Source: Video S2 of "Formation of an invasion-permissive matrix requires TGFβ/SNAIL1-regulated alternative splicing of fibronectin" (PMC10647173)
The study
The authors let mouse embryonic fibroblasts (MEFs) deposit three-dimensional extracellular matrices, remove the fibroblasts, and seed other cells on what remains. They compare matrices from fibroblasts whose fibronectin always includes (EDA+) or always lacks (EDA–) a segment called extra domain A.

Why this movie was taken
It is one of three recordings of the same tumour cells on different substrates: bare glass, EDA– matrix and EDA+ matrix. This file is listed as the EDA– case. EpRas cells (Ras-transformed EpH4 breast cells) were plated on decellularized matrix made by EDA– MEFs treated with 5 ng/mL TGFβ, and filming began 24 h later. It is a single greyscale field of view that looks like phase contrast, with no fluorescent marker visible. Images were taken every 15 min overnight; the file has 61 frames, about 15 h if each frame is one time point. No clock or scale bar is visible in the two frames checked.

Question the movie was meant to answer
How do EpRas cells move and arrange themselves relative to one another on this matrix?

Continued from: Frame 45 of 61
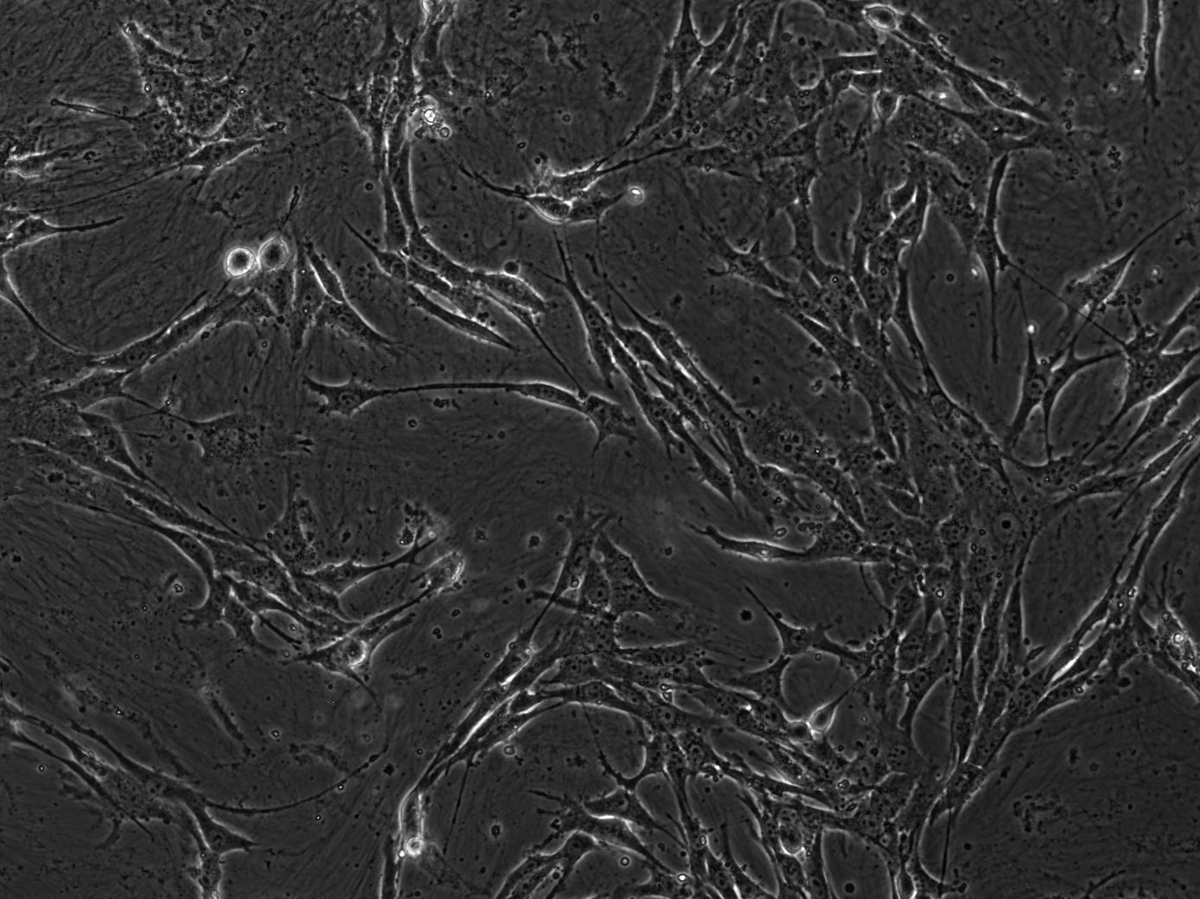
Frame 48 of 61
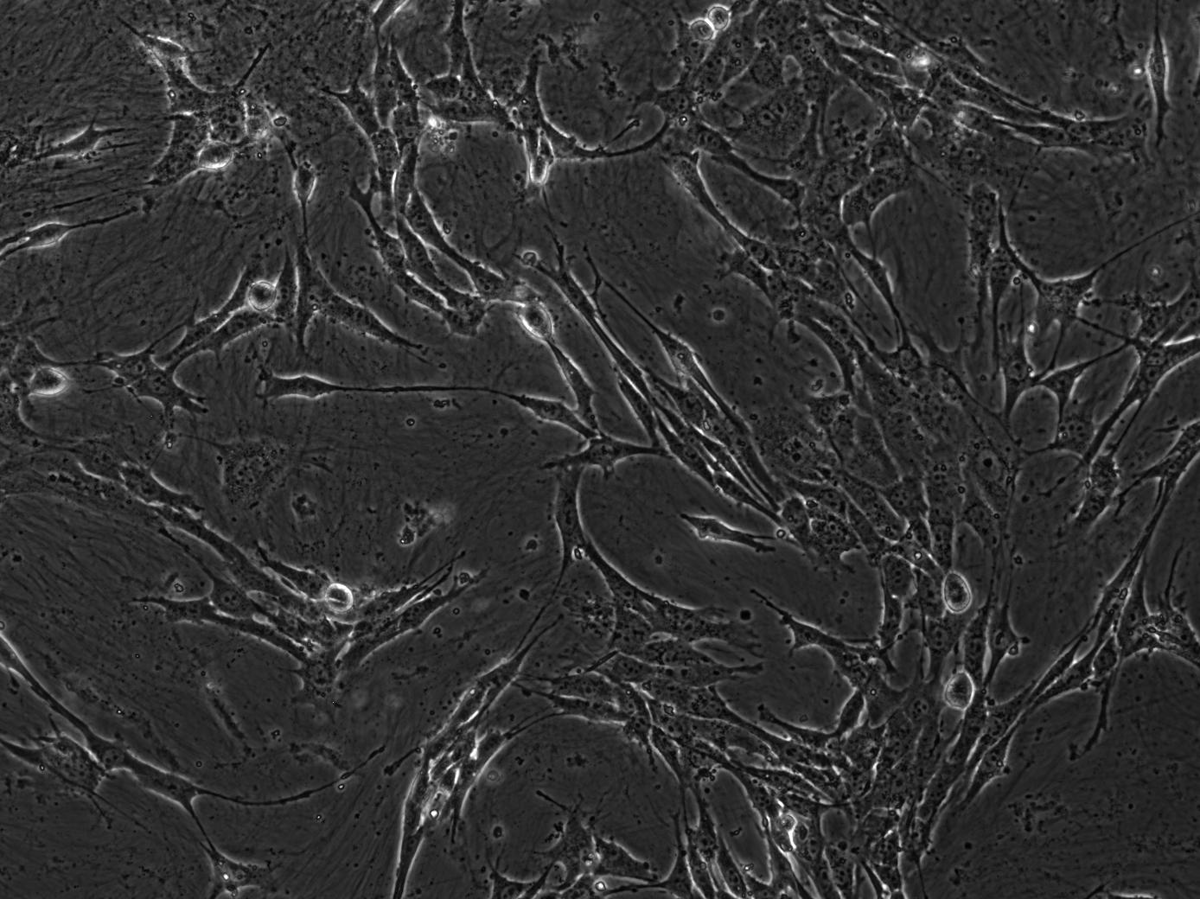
The EpRas cells rebuild links across the central clearing by pushing cells in from several sides. The horizontal spindle's end cell reaches the diagonal chain within 15 minutes; meanwhile a cell from the lower fan extends upward with a broad, thin front, touches it by 30 minutes and narrows into a smooth, concave-edged bridge. Actin-driven protrusion probably makes contact before actomyosin tension tightens the link. The thin tail between upright chain and spindle fills with an elongated cell, again suggesting that a process serves as a track, although the oval cell behind it may be rounding for mitosis.

A cell climbs out of the left-hand group, trailing a thread, and restores contact with the upper-left cells. Of that group's two spheres, one shrinks into flattened outlines while the other stays round, so their shared origin remains unproven. At the top, an oval cell becomes a doublet within 15 minutes, supporting division. The spindle left of the fan shortens and almost detaches, so links are still being lost.

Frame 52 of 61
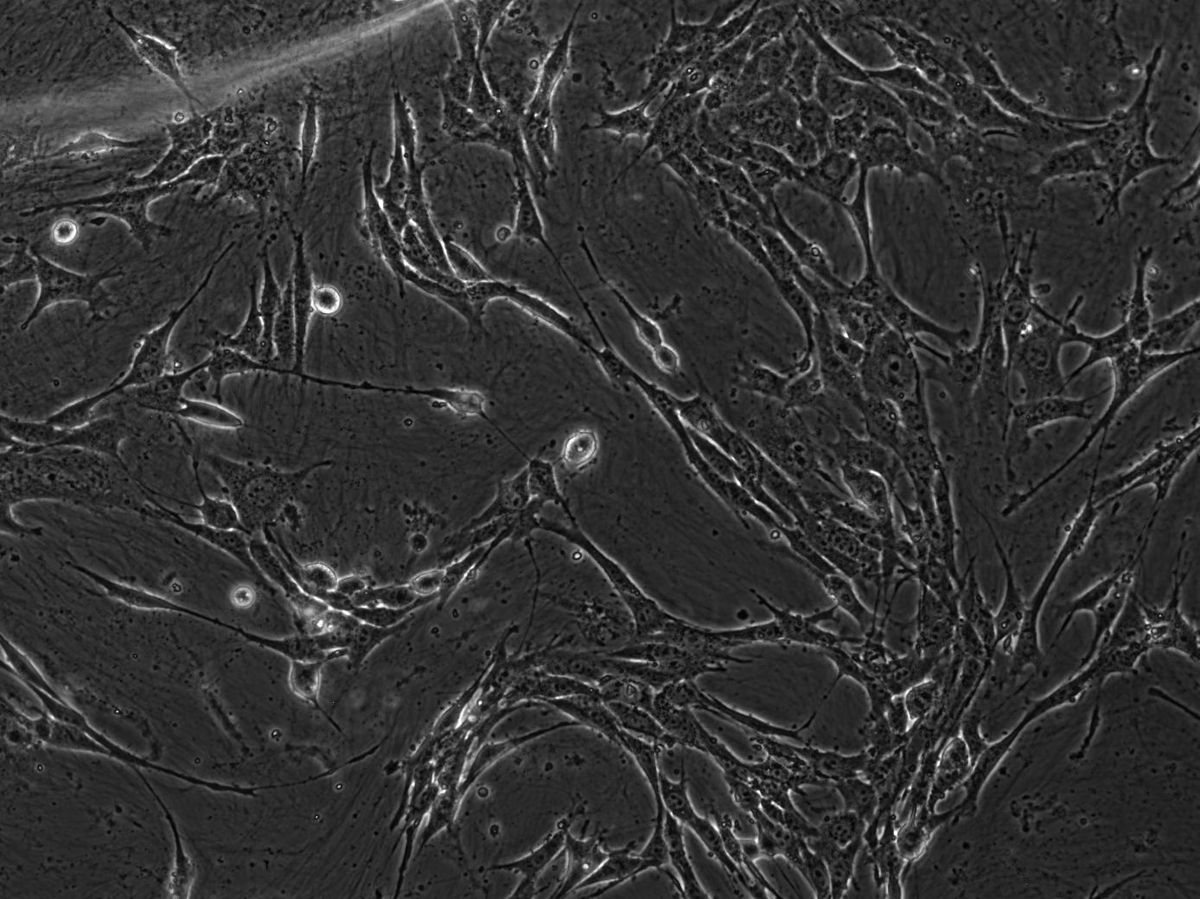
The EpRas network reroutes around the central clearing. The oval cell below the upright chain becomes a sphere within 15 minutes and its link to that chain opens to a thread, while its lower tether holds, so rounding again coincides with a lost contact. The chain's lower end then extends sideways, meets the diagonal chain by 30 minutes and forms a smooth, continuous cord, probably through actin-driven fronts followed by actomyosin tension. The bridge from the lower fan, which looked secure, lets go of the diagonal chain in about 30 minutes; its cells swing toward the lower-left sheaf and join it.

On the diagonal chain, a cell rounds for about 30 minutes, then becomes a tapered doublet, supporting division. The oval body near the freed bridge has not split; it is probably the first sphere, which leans into an oval and rides down with the cells it stayed tied to. The horizontal spindle's end draws back to a thread, while the left-hand group's right arm collapses into a sphere within 15 minutes. That group's thread to the upper-left cells also broke quickly, so the restored contact was transient.

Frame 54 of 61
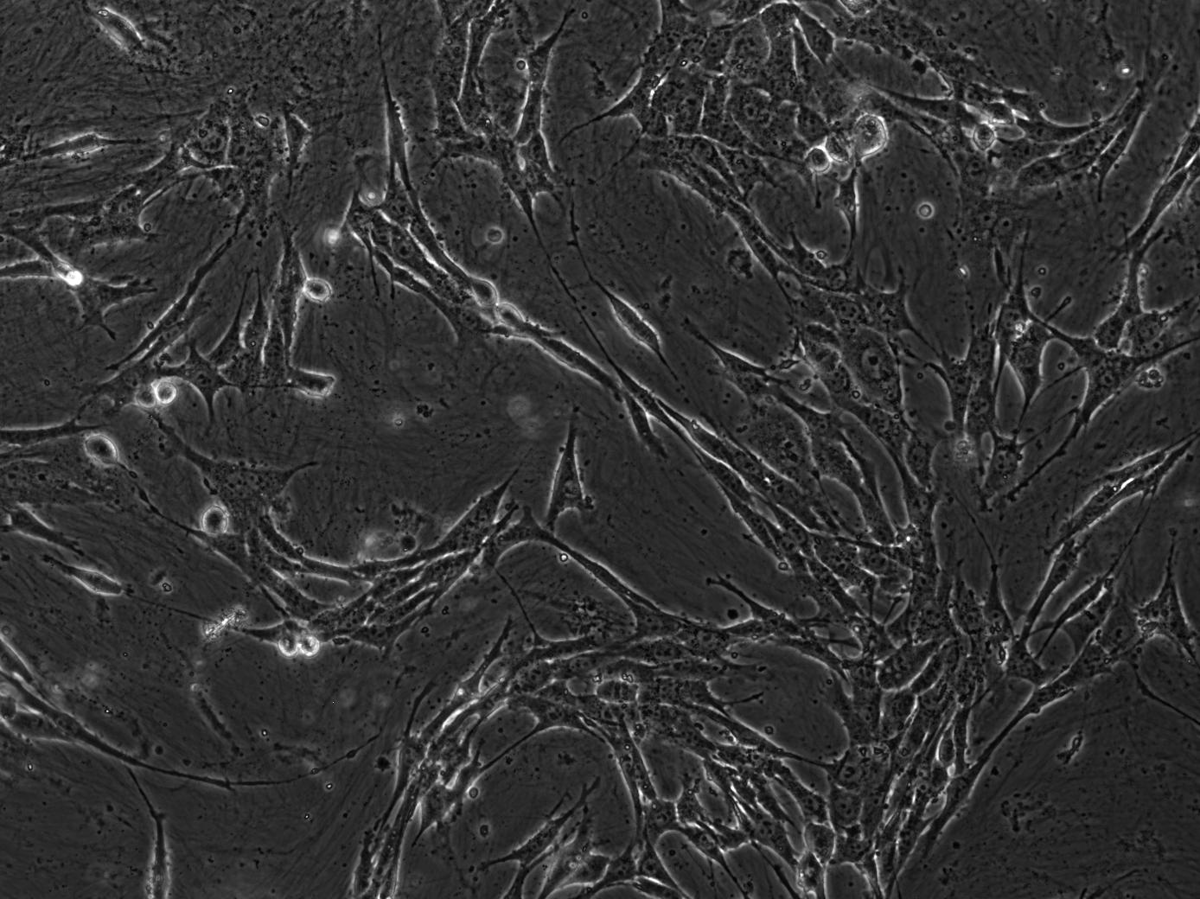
The EpRas cells lose the last link across the central clearing while several divide around its edges. The horizontal spindle's thread to the lower cord breaks within 15 minutes, and over 30 minutes the cell shortens into a stub beside the left-hand sheaf. This fast recoil-like shortening probably reflects actomyosin contraction once the tip's adhesion failed. The oval body near the freed bridge re-spreads within 15 minutes against the lower cord and becomes a tapered cell, with no clear pair. The cord itself tightens from bumpy rounded bodies into parallel spindles, so cells still align as the network opens.

Two cells bordering the clearing, one near the left sheaf and one below the cord, go from elongated to sphere to doublet in 30 minutes, good evidence of division. A round cell on the chain joined to the diagonal likewise gives two bodies along the chain's axis. At upper right, a large rounded cell sits where a bridge has thinned, again linking rounding with weaker contact. The diagonal chain's earlier tapered doublet now reads as one spindle, weakening that division.

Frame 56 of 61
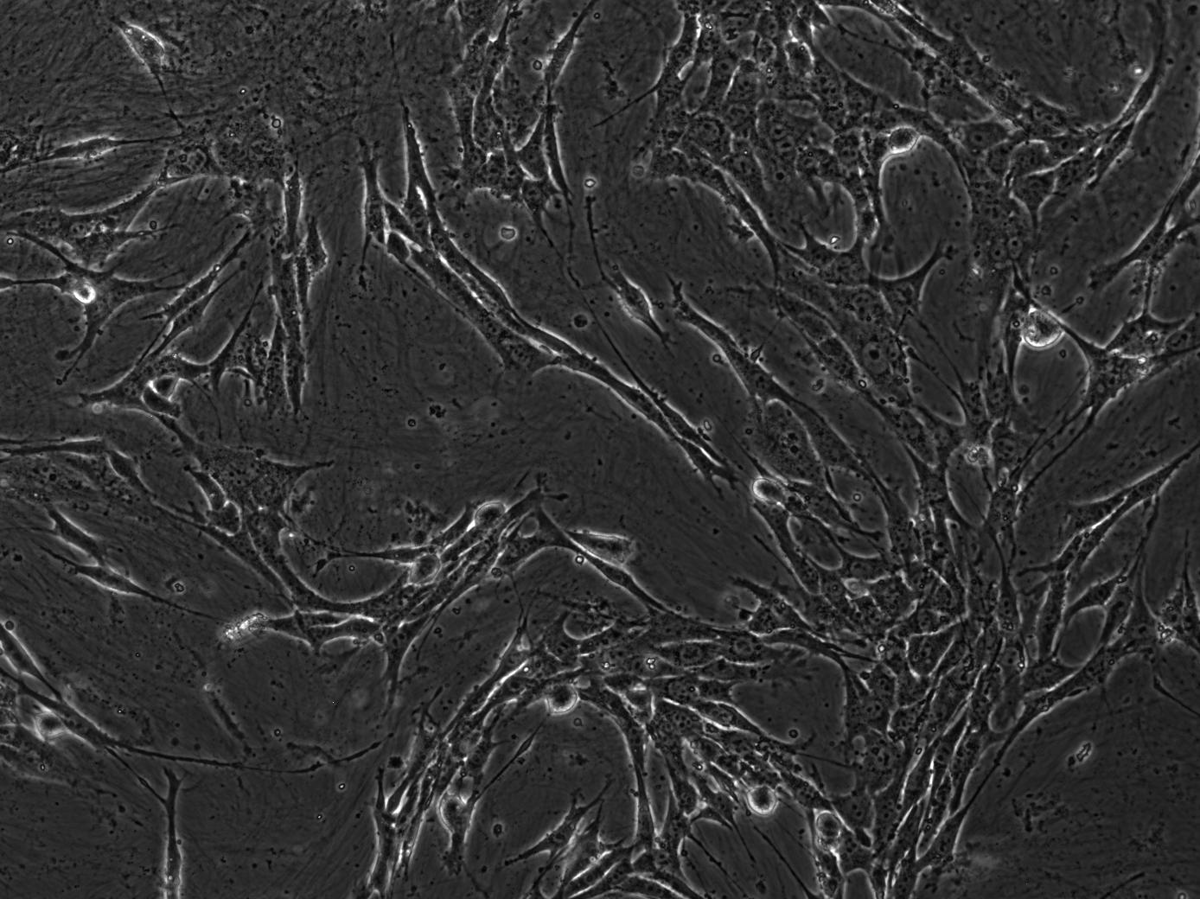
The EpRas cells around the central clearing finish a burst of divisions and return the daughters to the network. The doublet below the lower cord flattens into side-by-side spindles within 15 minutes, while the one near the left-hand sheaf takes about 30. Two spheres between them each become two bodies by 15 minutes and elongate by 30. The paired bodies on the chain joined to the diagonal also become parallel spindles. Renewed integrin adhesion probably drives this re-spreading along neighbours.

Links fail nearby. The cord's upper strand lets go of the broad cell at its left end in the second interval, leaving a free tip while rounded bodies appear along the cord; the lower strand stays as a concave, apparently tensed edge. The diagonal chain narrows and nearly parts from the fan beside a newly rounded cell, again coupling rounding to weakened contact. The stub beside the sheaf is absorbed into its upright alignment, so its retraction did not isolate it. New spheres in the fan have not yet split.

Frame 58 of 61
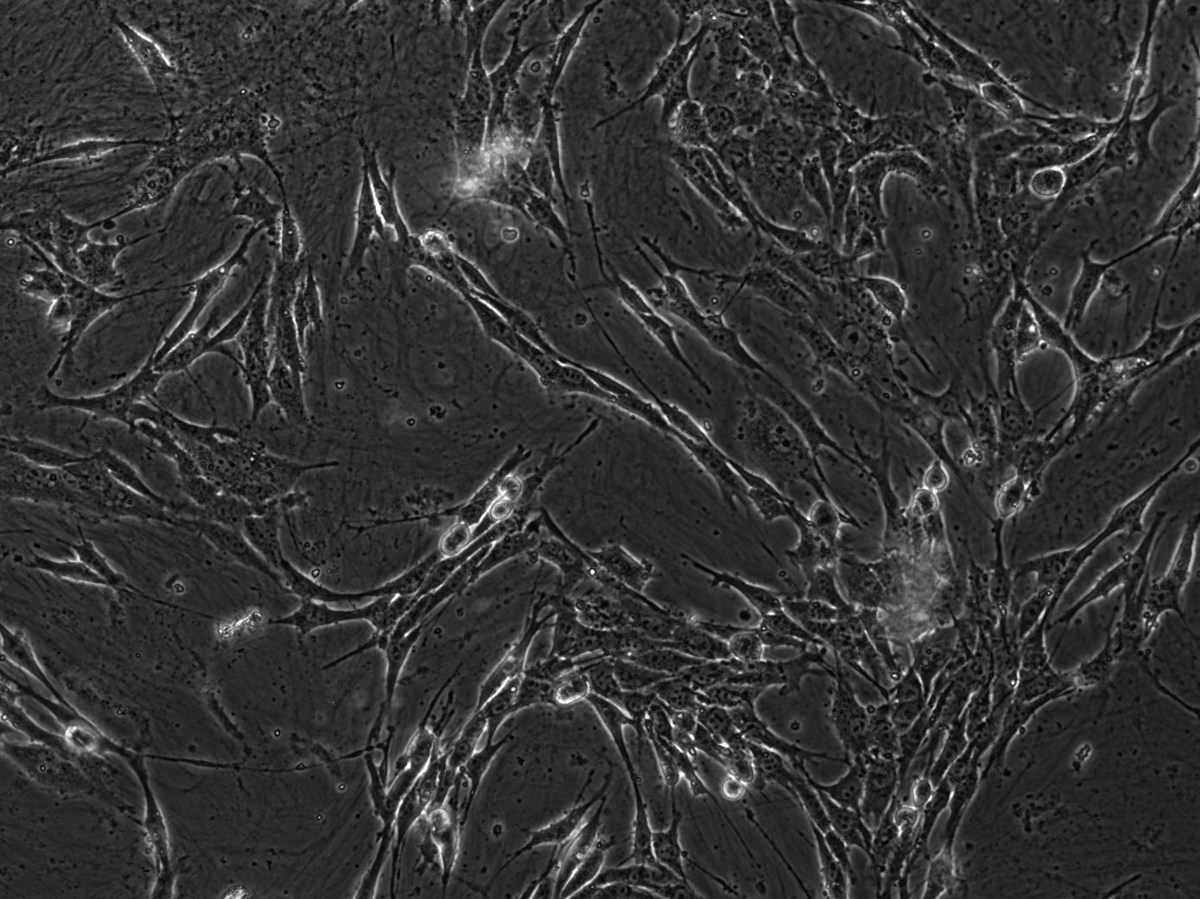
The EpRas cells re-secure the diagonal chain to the fan, so the near-parting I noted was brief. The rounded cell at that joint flattens within 15 minutes as the chain's lower end slides across, making a continuous edge that holds for the next interval. Renewed adhesion followed by actomyosin tension would explain it. The lower cord behaves differently at its two ends. Its freed left strand draws its thicker part back toward the cord and leaves a thin thread in the clearing, which looks like rear retraction. Its opposite, upper tip pushes a long, thin process toward the diagonal chain, which suggests actin-driven probing for a new contact. The spindle row beyond the diagonal chain also grows a side arm that reaches, or nearly reaches, the cells above it.

Division continues. A sphere on the cord becomes a touching doublet within 15 minutes, and oval cells at the fan's upper edge and on its stem do likewise. By contrast, the large rounded cell at upper right flattens without a clear pair. Drifting material now hides part of the fan.

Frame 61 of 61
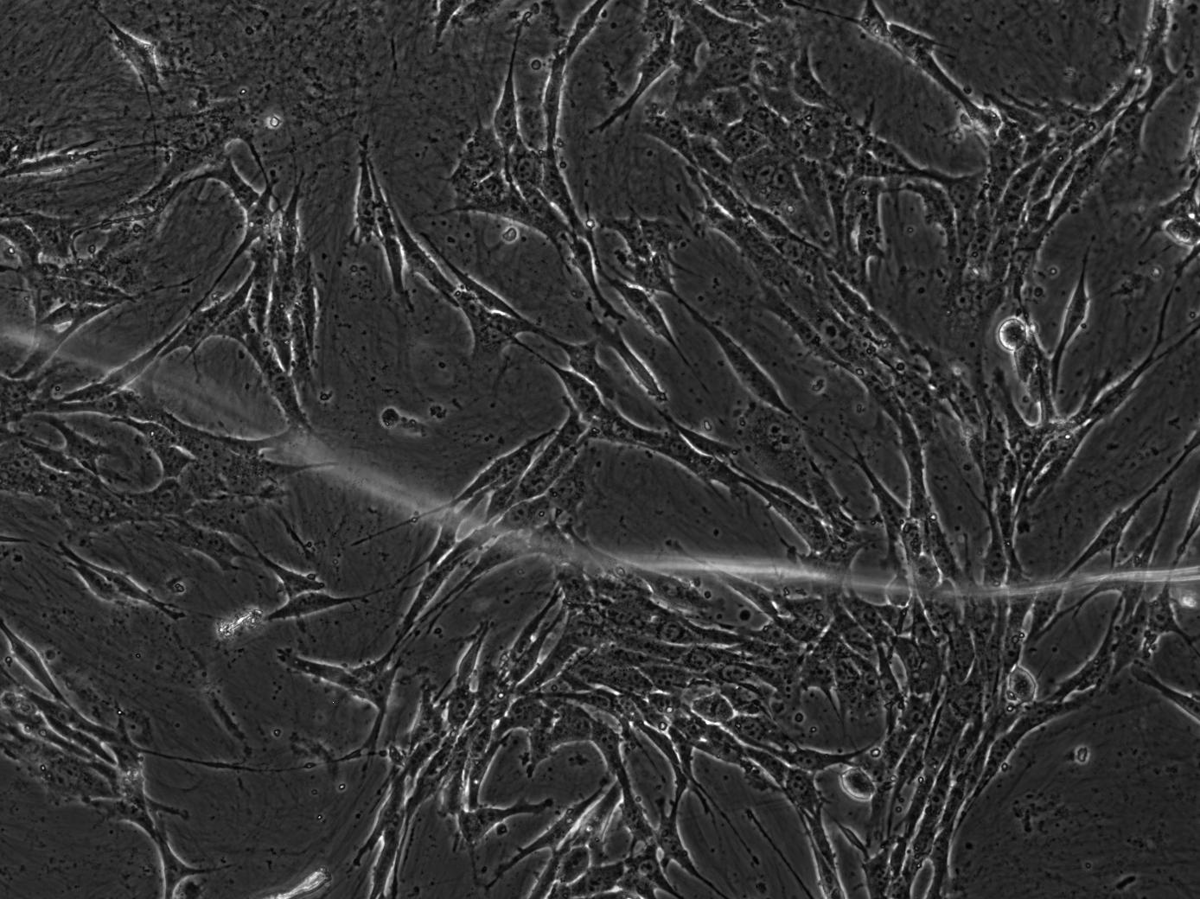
The EpRas cells close the central clearing's gap by building from both sides. The lower cord's probing tip approaches the diagonal chain while the chain bulges toward it; they almost touch within 15 minutes, fuse into a Y-shaped junction by 30 and hold to the end. Actin-driven protrusion followed by actomyosin tension probably shapes its concave edges. The cord's doublet flattens into spindles in the same interval, so daughters help fill the new arm. The cord's lower strand, which I called tensed, thins at its left-hand end to a thread by 30 minutes and has parted by 45, so one link replaces another. The upper cluster's cells also advance down their thin process to the neighbouring spindles.

At upper right, an oval cell becomes a doublet within 15 minutes and then flattens, supporting division; newer spheres remain unresolved. Through the film, these cells stay aligned and loosely adhesive while swapping partners, without forming a stable sheet. This film alone cannot attribute that behaviour to missing EDA. The final bright band is probably out-of-focus floating material.

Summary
EpRas cells crawl as spindles over fibroblast-made matrix, probably using integrin adhesion, actin-driven fronts and actomyosin contraction. They hold neighbours through contacts that form and yield easily. At the start (24 h after plating) they already lay in aligned cords with open matrix between them. By 1.5 h cells were streaming along a cord and collecting in a dense, parallel fan, which persisted while its members changed. Links broke by 3 h, and cells kept trading partners. Division continued: round cells became doublets and then flattened spindles, most clearly at about 5.5, 8.5–8.75 and 13–13.75 h. Daughters rejoined the cords, and by 9.25 h one pair had widened a bridge. At about 10.5–11 h a bridging cell let go of the diagonal chain and crossed open matrix alone. Bridges across the central clearing formed by 11.75 h, failed by 13.25 h and were replaced by a Y-shaped junction near 15 h. The cell-textured area rose from about 35% to 56% of the field; division contributed, and migration into view may have too.

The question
The movie answers it for one field. On this EDA– matrix, EpRas cells move mainly as loose, aligned streams: they touch side by side or end to end, separate and reconnect, and some travel alone. Frames 1–7 show streaming, 13–20 partner exchange, 41–45 solitary crossing, and 48–61 bridges lost and rebuilt. Local alignment persists, densest in the fan, but no stable cobblestone sheet forms. In the companion glass recording the cells instead stay in compact cobblestone islands, so spindles and cords go with the matrix rather than the cell line alone. In the EDA+ recording cells also form aligned spindle cords, but beside them a closely packed cluster persists and grows. Over one hour, the cell-textured area overlaps its earlier position by about 54% here, 68% on EDA+ and 73% on glass, so this field rearranges most. That fits looser association without EDA, but each condition is one field, this one is more crowded, and fibril layout may differ. Without tracking there are no speeds or persistence, and causation by EDA remains unproven.

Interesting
1. Rounding often coincides with a lost or thinned link, and daughters may then repair it (frames 34–38, 38–41). Division could both loosen and rebuild the network; other cells dismantle integrin adhesions at mitotic entry (PMC9106588). I am moderately confident of the association, less of causation. Test: image a histone reporter with membrane and adhesion markers, and compare link lifetimes with and without mitotic arrest.

2. Several cells round and re-spread without visible daughters (frames 29, 38, 54). This could be detachment and re-adhesion, or failed cytokinesis; hidden daughters remain possible. In other cells, interphase rounding after partial adhesion loss closely resembles mitotic rounding, retraction fibres included (PMC10165398), so shape alone cannot decide. I am confident of the shape change, unsure of its cause. Test: track nuclei and DNA content with confocal depth and a cell-cycle reporter.

3. Cell bodies sometimes advance along thin processes that already join groups (frames 34, 48, 61). Processes may act as tracks, or both may follow the same matrix fibril. Confidence is low to moderate. Test: label fibronectin and membranes, cut processes by laser, and see whether followers still take that path.

